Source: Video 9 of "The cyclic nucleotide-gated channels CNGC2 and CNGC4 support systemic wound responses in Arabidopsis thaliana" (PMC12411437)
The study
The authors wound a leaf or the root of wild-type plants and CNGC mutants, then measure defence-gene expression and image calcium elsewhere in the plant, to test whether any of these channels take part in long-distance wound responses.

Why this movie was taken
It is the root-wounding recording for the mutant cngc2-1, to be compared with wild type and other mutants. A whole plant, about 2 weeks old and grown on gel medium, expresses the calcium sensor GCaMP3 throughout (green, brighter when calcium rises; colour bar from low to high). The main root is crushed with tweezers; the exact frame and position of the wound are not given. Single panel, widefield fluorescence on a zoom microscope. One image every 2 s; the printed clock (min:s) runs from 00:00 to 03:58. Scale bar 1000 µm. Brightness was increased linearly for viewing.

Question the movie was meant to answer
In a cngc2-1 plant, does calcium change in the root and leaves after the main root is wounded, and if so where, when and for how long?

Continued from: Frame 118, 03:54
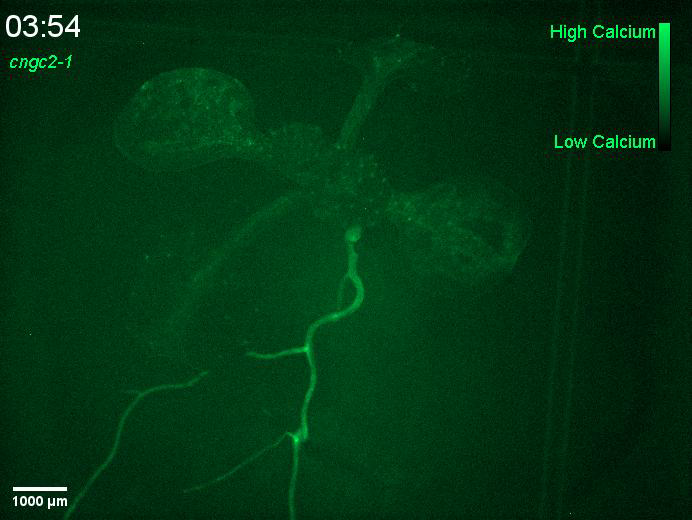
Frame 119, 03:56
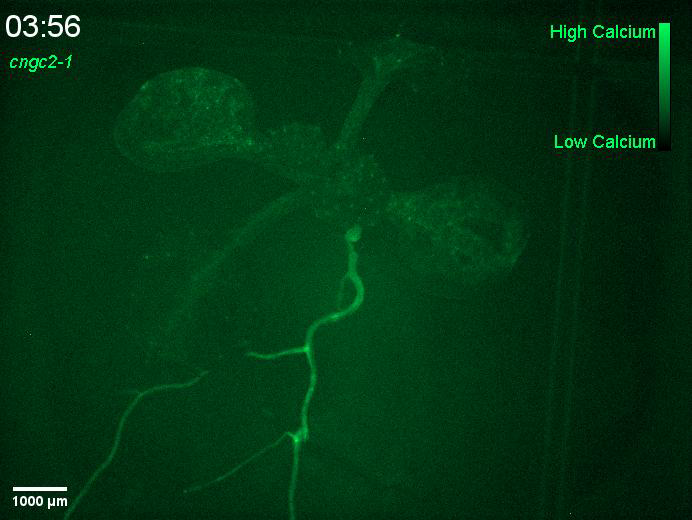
The cngc2-1 plant does not visibly change its calcium state over these 2 s, about 178 s after tweezer contact: no new GCaMP3 front leaves the wound, and no leaf regains a bright vein network. The right leaf's mottle looks slightly crisper, with its dark islands a little clearer again. This is within frame-to-frame variation and most likely a small focus shift, so part of the island's blurring by 03:54 was probably defocus rather than calcium entry into the last mesophyll.

The organs therefore remain at different stages. The lower left leaf is near background apart from the resting glow of its petiole, the uppermost leaf keeps weak signal in its petiole and blade base, and the rounded leaf holds its late mottle. The root is at about its starting level beside the rosette but stays brighter than before from the wound to just above the upper lateral, so cells there may still be balancing some calcium entry against removal, although the changed focus since wounding could also contribute.

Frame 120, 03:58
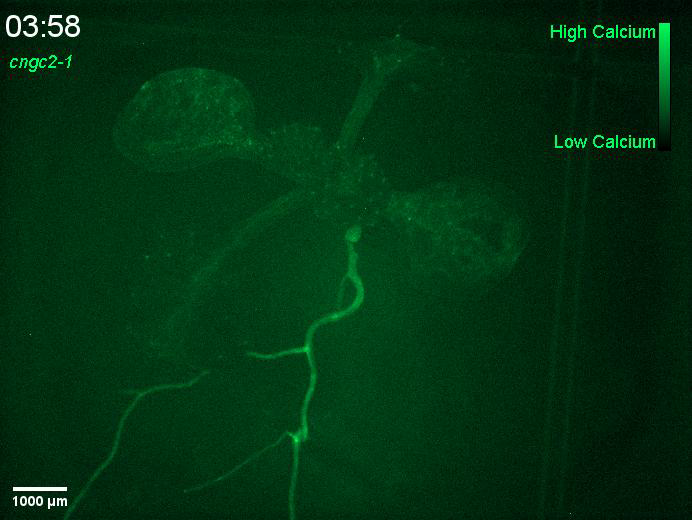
The cngc2-1 plant shows no new calcium event in these last 2 s, 180 s after tweezer contact. The lower left petiole looks slightly clearer while the right leaf's mottle looks a little softer. Such small, opposite shifts within one frame fit focus or flicker better than calcium entry or removal.

The recording therefore ends with the plant largely, but not evenly, recovered. The lower left blade, which rose early and strongly, is near background, whereas the rounded leaf is at its brightest since the wave arrived. The root has lost most of its rise, completely beside the rosette and incompletely nearer the wound. Each leaf's cells probably clear calcium on a schedule set by when and how strongly the messenger reached them. Without normal CNGC2, the wound signal still climbed the root, entered leaf veins within about 16 s and spread into mesophyll, so other channels, probably glutamate receptor-like ones, can support it. Whether CNGC2 tunes its speed, size or duration needs the wild-type comparison.

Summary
A wounded root can alert distant leaves through connected vasculature. Damage probably releases glutamate and disturbs pressure, and channels then admit calcium along the route, which GCaMP3 reports. This cngc2-1 plant rested until tweezers crossed the main root at about 00:58. By 01:04 calcium was raised on both sides of the injury, and the rise reached the rosette base by 01:10–01:12, about 0.4 mm/s, within the 0.06–1 mm/s reported for vascular calcium waves (PMC9586480). It appeared in young central leaves and the lower left leaf at 01:14, filled that leaf's vein network by about 01:24, and reached the uppermost leaf by 01:28. From 01:28–01:36 signal spread from veins, probably into mesophyll, while cells that responded first began recovering. Recovery began in the root: beside the wound it was half complete by about 01:24, and it moved up toward the rosette over the next half minute. The lower left leaf recovered mostly between 01:44 and 02:54. The right leaf responded longer and more diffusely, brightest near 02:40–02:54, and the rounded upper left leaf weakly, late and still rising at the end.

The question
Yes: calcium changes in both root and leaves after wounding. The root rises within 6–12 s (01:04–01:10), is brightest at about 01:06–01:20, loses over half its rise along most of its length by about 01:55, then declines slowly. At 03:58 it is at its starting level beside the rosette but still higher between the wound and the upper lateral. Leaf veins respond from about 16 s (01:14), most strongly around 01:24–01:36. The lower left leaf's rise lasts roughly 1–1.5 min and the right leaf's more than 2 min. The movie answers where and when clearly for the lower left, uppermost and central leaves. It answers only partly for the root, because refocusing at wounding complicates its baseline and its brightest parts reach the display limit, and for the rounded leaf, whose response outlasts the recording. Normal CNGC2 is not essential. In the study's wild-type root-wounding recording the first leaf veins also light about 14 s after the root is disturbed, but the wound lies outside that view, so single plants cannot show whether speed, size or duration changed.

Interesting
First, the rounded upper left and right leaves may be cotyledons: they lie roughly opposite each other, and the right one shows a few large vein loops. Both respond more slowly or weakly than the lower left leaf, so organ type or vascular connection may set sensitivity. Confidence is moderate; numbering leaves and imaging many plants, including wild type, would test it.

Second, signal races along veins but creeps outward at about 4–5 µm/s, leaving late rims in the lower left leaf while its veins fade. This is close to the 7.5 µm/s at which local, GLR3.3-dependent waves start in other work (PMC9586480), and suggests a slowly diffusing messenger, perhaps glutamate, recruiting mesophyll. I am fairly sure of the pattern, less of the cause; an apoplastic glutamate sensor and cngc2-1 combined with glutamate receptor-like channel mutants would test it.

Third, the lower left blade's finer veins light before its petiole and midvein brighten, and the petiole stays weak. In the study's close-up of another cngc2-1 leaf, and in its wild-type plant, the midvein or petiole lights as early as the blade veins or earlier, so this is probably not an effect of the mutation; deep veins or the way this leaf faces may hide the signal. Confidence is low to moderate; confocal or light-sheet imaging with a ratiometric sensor could decide.

